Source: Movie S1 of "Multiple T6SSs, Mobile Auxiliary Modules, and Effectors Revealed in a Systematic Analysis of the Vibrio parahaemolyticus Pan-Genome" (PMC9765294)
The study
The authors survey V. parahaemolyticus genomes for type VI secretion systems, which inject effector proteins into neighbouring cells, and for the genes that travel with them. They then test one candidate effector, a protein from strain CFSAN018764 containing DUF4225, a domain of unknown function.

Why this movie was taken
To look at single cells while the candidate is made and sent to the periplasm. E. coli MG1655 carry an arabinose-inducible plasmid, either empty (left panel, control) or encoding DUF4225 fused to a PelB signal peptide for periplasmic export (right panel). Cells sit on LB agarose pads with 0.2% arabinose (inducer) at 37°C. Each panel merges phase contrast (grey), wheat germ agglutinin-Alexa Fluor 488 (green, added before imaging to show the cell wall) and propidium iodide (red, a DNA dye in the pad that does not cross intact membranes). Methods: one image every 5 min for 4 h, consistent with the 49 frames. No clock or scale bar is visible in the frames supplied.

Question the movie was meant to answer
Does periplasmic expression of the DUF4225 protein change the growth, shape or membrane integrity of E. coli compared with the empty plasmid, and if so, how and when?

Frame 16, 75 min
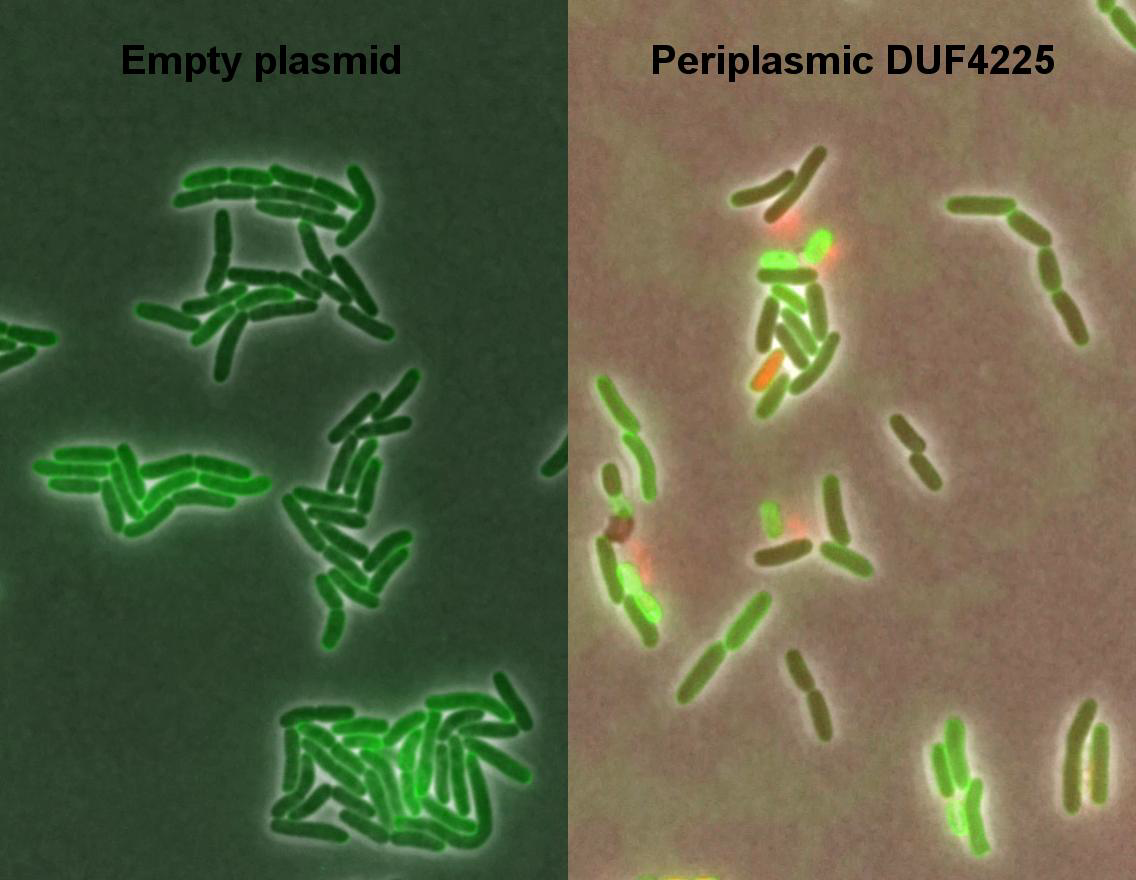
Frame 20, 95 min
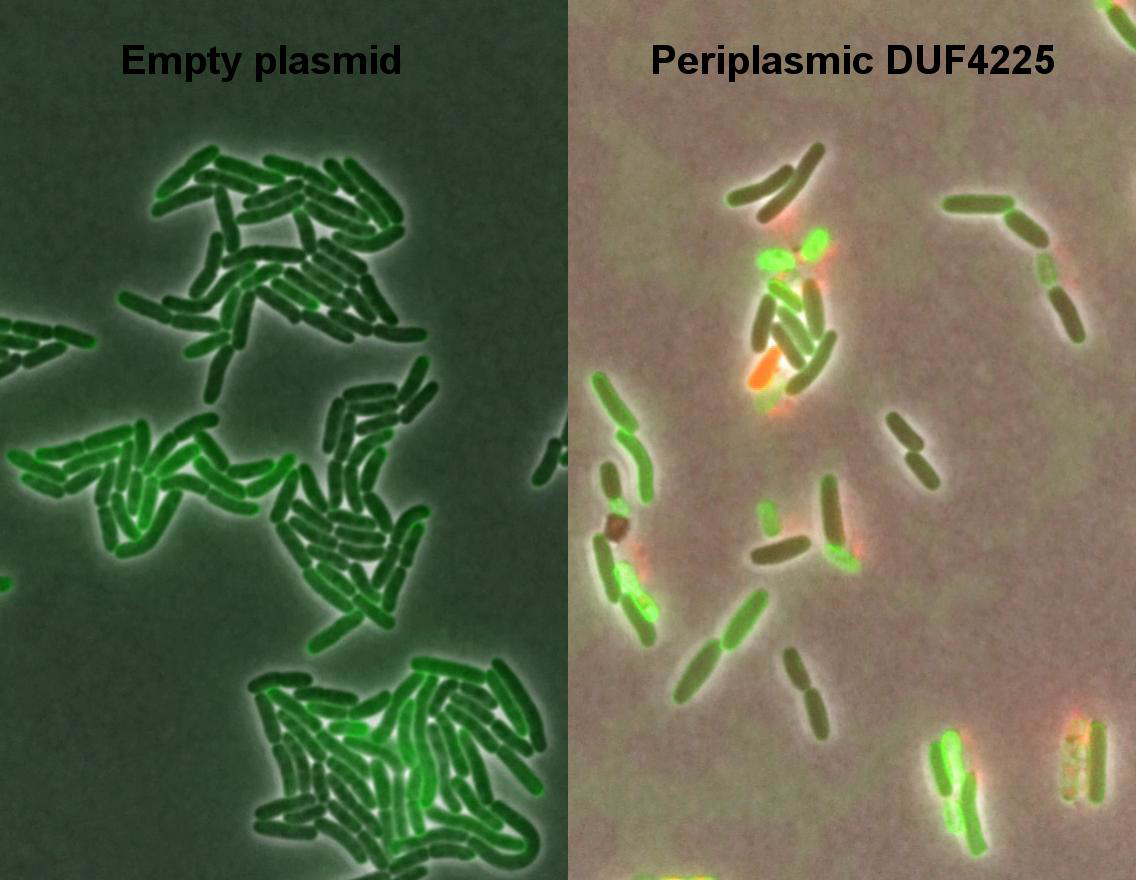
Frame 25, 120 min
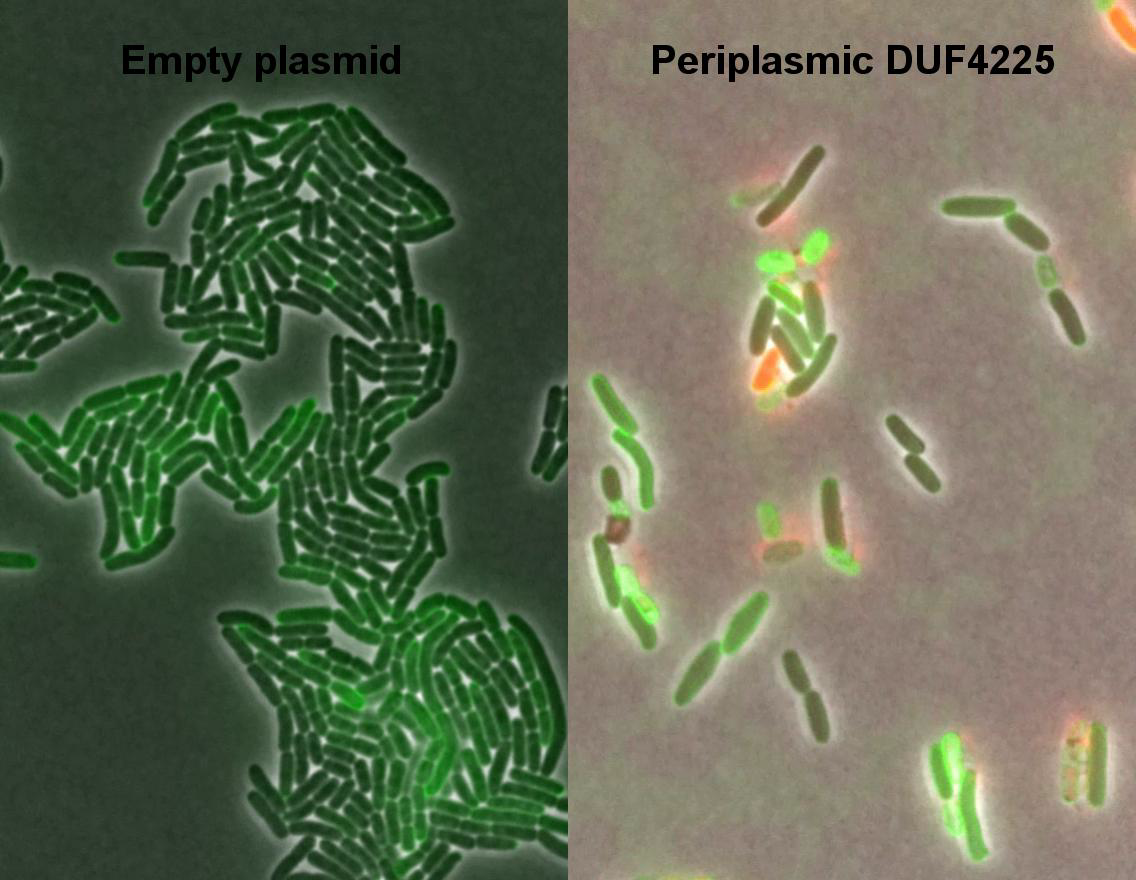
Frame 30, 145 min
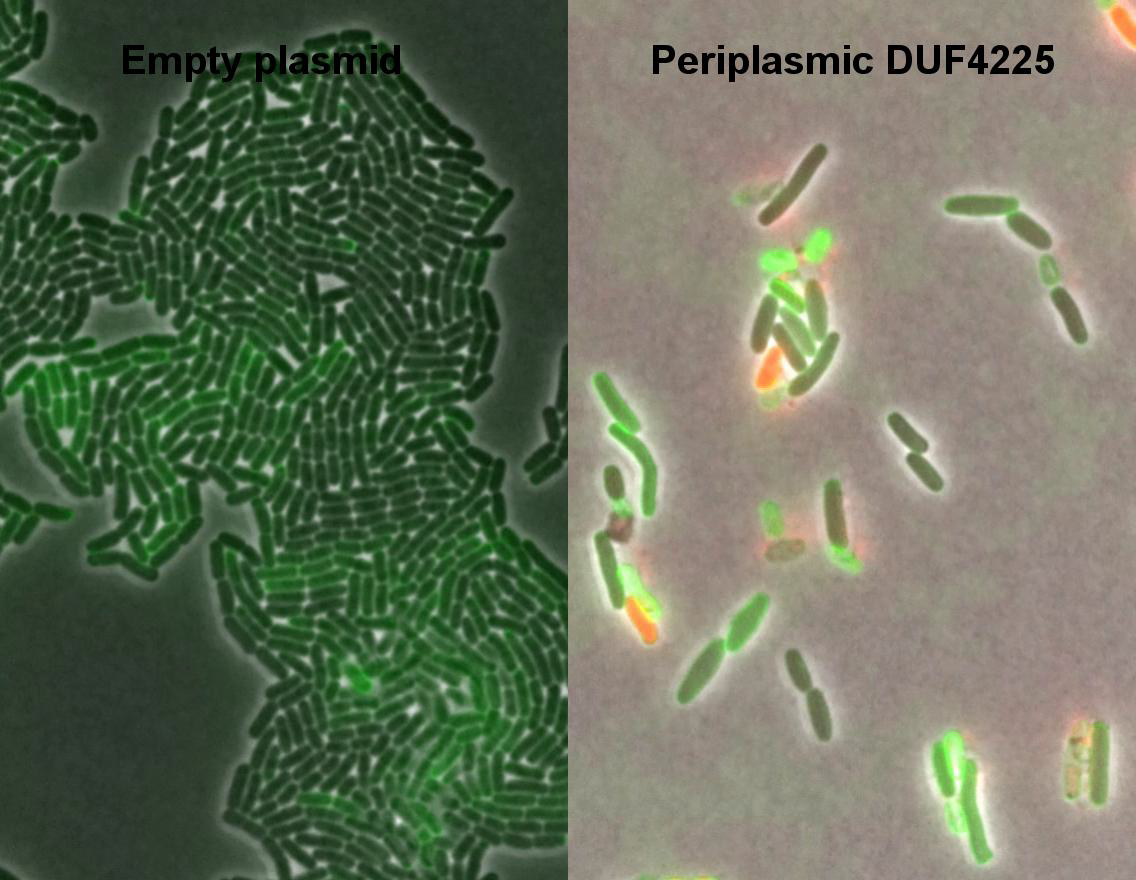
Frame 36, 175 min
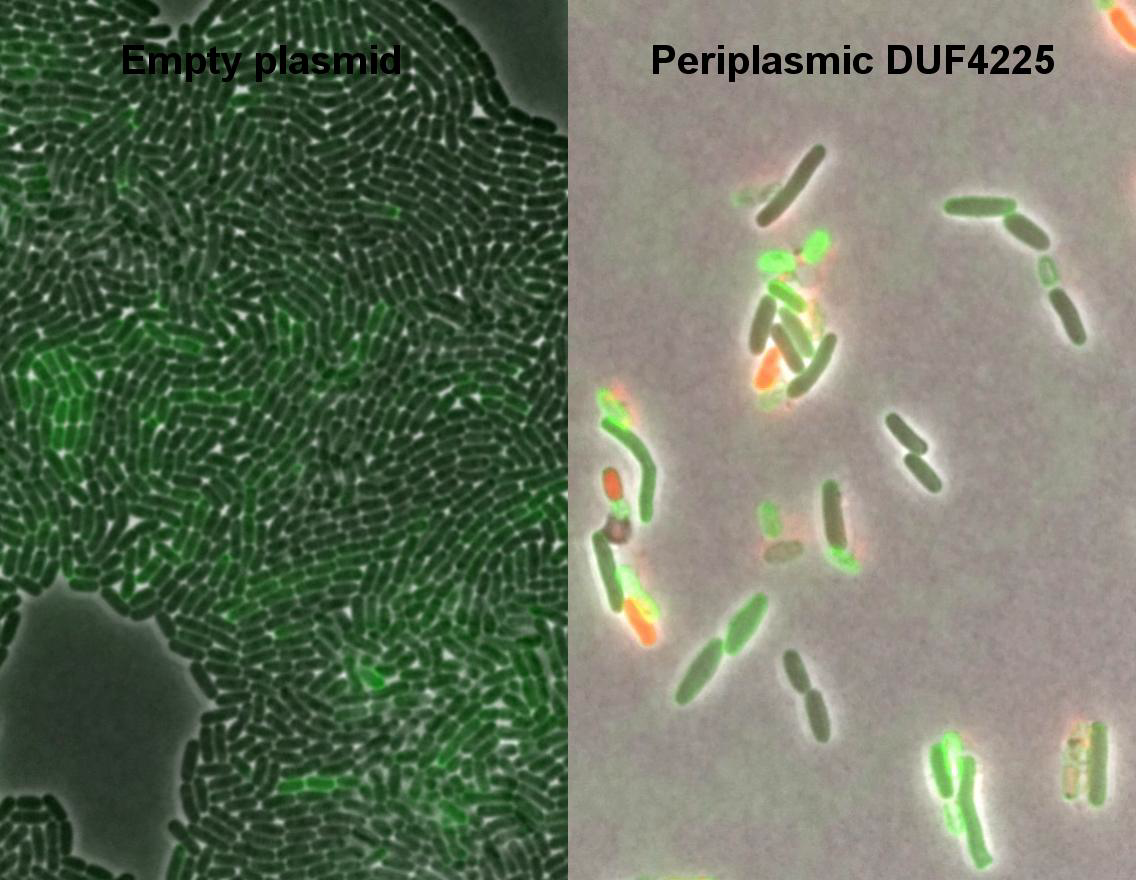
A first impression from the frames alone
Two failure modes with different timing: bursts fade out as growth stops, while shape-preserving leaks keep occurring. Seen: rods that pale within 5 min, mostly with propidium iodide outside, are concentrated at about 50-105 min, with only two later cases (155 and 165 min). Rods that fill with dye but keep their shape appear singly at about 75, 120, 140, 175, 185 and 220 min (two cells). Inference: bursting may need residual growth, turgor or active autolysins and so declines after arrest, whereas leakage looks like a slow, roughly constant-rate event that does not need growth. One lesion with two growth-dependent outcomes would explain why the movie suggests both wall and membrane damage. The counts are small, and early removal of sensitive cells could also make bursting decline.

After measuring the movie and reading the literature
Toxin-making bacteria burst early, leak later
In one field of bacteria making this toxin, 17 of 19 bursts came in the first 105 minutes while 5 of 6 dye-filling failures came later, but a cell's own growth rate did not predict which failure it suffered.

Two tests go against the growth part of this idea. Cells about to burst were not elongating faster than cells alive beside them, and leaking cells do not stand out once the leak's own shrinkage is kept out of the measurement. The decisive experiments, stopping growth or adding an osmoprotectant, cannot be done from this movie.

The observation itself is real. Of 43 complete E. coli cells making exported DUF4225 protein, 19 burst: they pale within one frame, usually with dye outside. Six instead keep a dark rod outline and fill with propidium iodide, and 18 show no failure by 240 min. Seventeen of 19 bursts came by 105 min; five of six leaks came later (Fisher p=0.002). Counting simultaneous bursts in sister or neighbouring cells once still gives p=0.004. The control half has no dye-positive cells, and Fig. S4 agrees.

Median elongation collapses during the wave, from 0.75/h at 40 min to 0.10/h at 85 min and about zero by 130 min. Eleven of 19 bursters were still elongating at 0.1/h or more, but so were their neighbours: in time-matched comparisons bursters rank 0.32-0.39, at or below the middle. Bursting and growth therefore decline together without a visible link from cell to cell. Bursters were already somewhat slower at 20-40 min, so loss of the most affected cells would explain the decline equally well. Four of 25 cells alive at 110 min kept elongating and none failed, against 7 of 21 others; that is suggestive only.

Leakage can occur without growth: four of six leaking cells were arrested beforehand, while two were still growing slightly. My earlier statement that all six were arrested is withdrawn. The leak rate is not clearly constant (0.03, 0.04, 0.17 per cell-hour), and five of six cells fill in about 5-10 min rather than slowly. Five lose 11-20% of their area, compatible with loss of turgor, which was not measured.

The paper already describes both appearances and says internal staining comes mostly at later stages; Fig. 4B shows it in separate channels. What is added is a count and a cell-level growth test. Growth-linked lysis is known for beta-lactams, and growth-dependent action for the T6SS amidase Tae.

Seen: two modes with different timing in one field. Untested: wall damage, toxin dose, turgor and whether one lesion underlies both. With six leaks and no second movie, the finding is genuine but modest and mostly already in print.

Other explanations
1. Bursting requires a cell's own current elongation (the reader's idea). For: bursts fade with median growth; 11 of 19 bursters at 0.1/h or more; only 2 bursts after arrest. Against: no excess over time-matched neighbours (rank 0.32-0.47 over all versions); both late bursts at -0.03 and 0.04/h; 0 of 4 sustained growers burst. A population-wide dependence on turgor or autolysins remains possible. About 0.15.

2. Early removal of a sensitive or high-toxin subset. For: bursters were already slower at 20-40 min (rank 0.32, p=0.006; 0.36, p=0.03 without two cells). Against: no toxin reporter. It overlaps with the best explanation; about 0.5 as a contributor.

3. Late leaks are toxin-independent death of arrested cells (light, PI, pad exhaustion). For: the leak hazard rises late. Against: none seen in the control, but control cells were growing and crowded, so arrest is not matched. About 0.2.

4. Display or segmentation artefact for the two modes. Phase and PI step together and Fig. 4B shows them in separate channels. Below 0.03.

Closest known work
Nearest: PMC9765294 (source, opened): reports both appearances and that internal PI is mostly late. Left as new: counts per cell, hazards, the time-matched growth test, and the finding that most leaks fill within about 10 min.

PMC10333910 (opened, passages): beta-lactam lysis probability rises with filamentation, and population lysis rate tracks growth rate. Same idea of growth-linked lysis; different agent.

PMC8372035 (opened, passages): bulging and turgor-driven lysis under cephalexin; no leak mode in the passages read.

PMC7811202 (opened, passages): the T6SS amidase Tae suppresses E. coli only when it is actively growing. Nearest growth-dependence result for a T6SS effector; not burst versus leak.

PMC10139938 (opened, passages): arabinose-induced periplasmic MltA/B gives rounding, lysis, then regrowth.

PMC10896071 (opened, passages): explosive lysis and gradual PI uptake coexist in levofloxacin-treated P. aeruginosa.

PMC9270033 (opened): nothing on failure modes in the passages returned.

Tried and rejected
Withdrawn from my first version: that all 6 leaking cells had stopped elongating and rank low (0.22, p=0.01). That window included shrinkage from the leak itself (32L already had PI 31). Ending it one frame earlier gives rank 0.34 (p=0.19), two frames earlier 0.48 (p=0.90); cells 18 and 32L were at 0.10 and 0.05/h. Also narrowed: that sustained growers are spared (0 of 4 failed, not significant).

Faster elongation in bursters: not found at any lag; area growth rank 0.32-0.47 by lag and exclusions, p=0.004-0.67, never above 0.5. Raw burst-versus-leak elongation difference (p=0.0007): confounded with time. Width and WGA brightness: rank 0.59-0.65 and 0.59-0.64, significant at best after exclusions; not claimed. Shorter cells burst: rank 0.35, p=0.02 with all, 0.39, p=0.12 without two; not claimed. Constant leak hazard: marginal. Control area growth estimate: unreliable, not used. Closely packed cells (38/40, 30/32, 39/43, 18/20) have approximate lengths, and cell 18's area trace is contaminated by its neighbour.

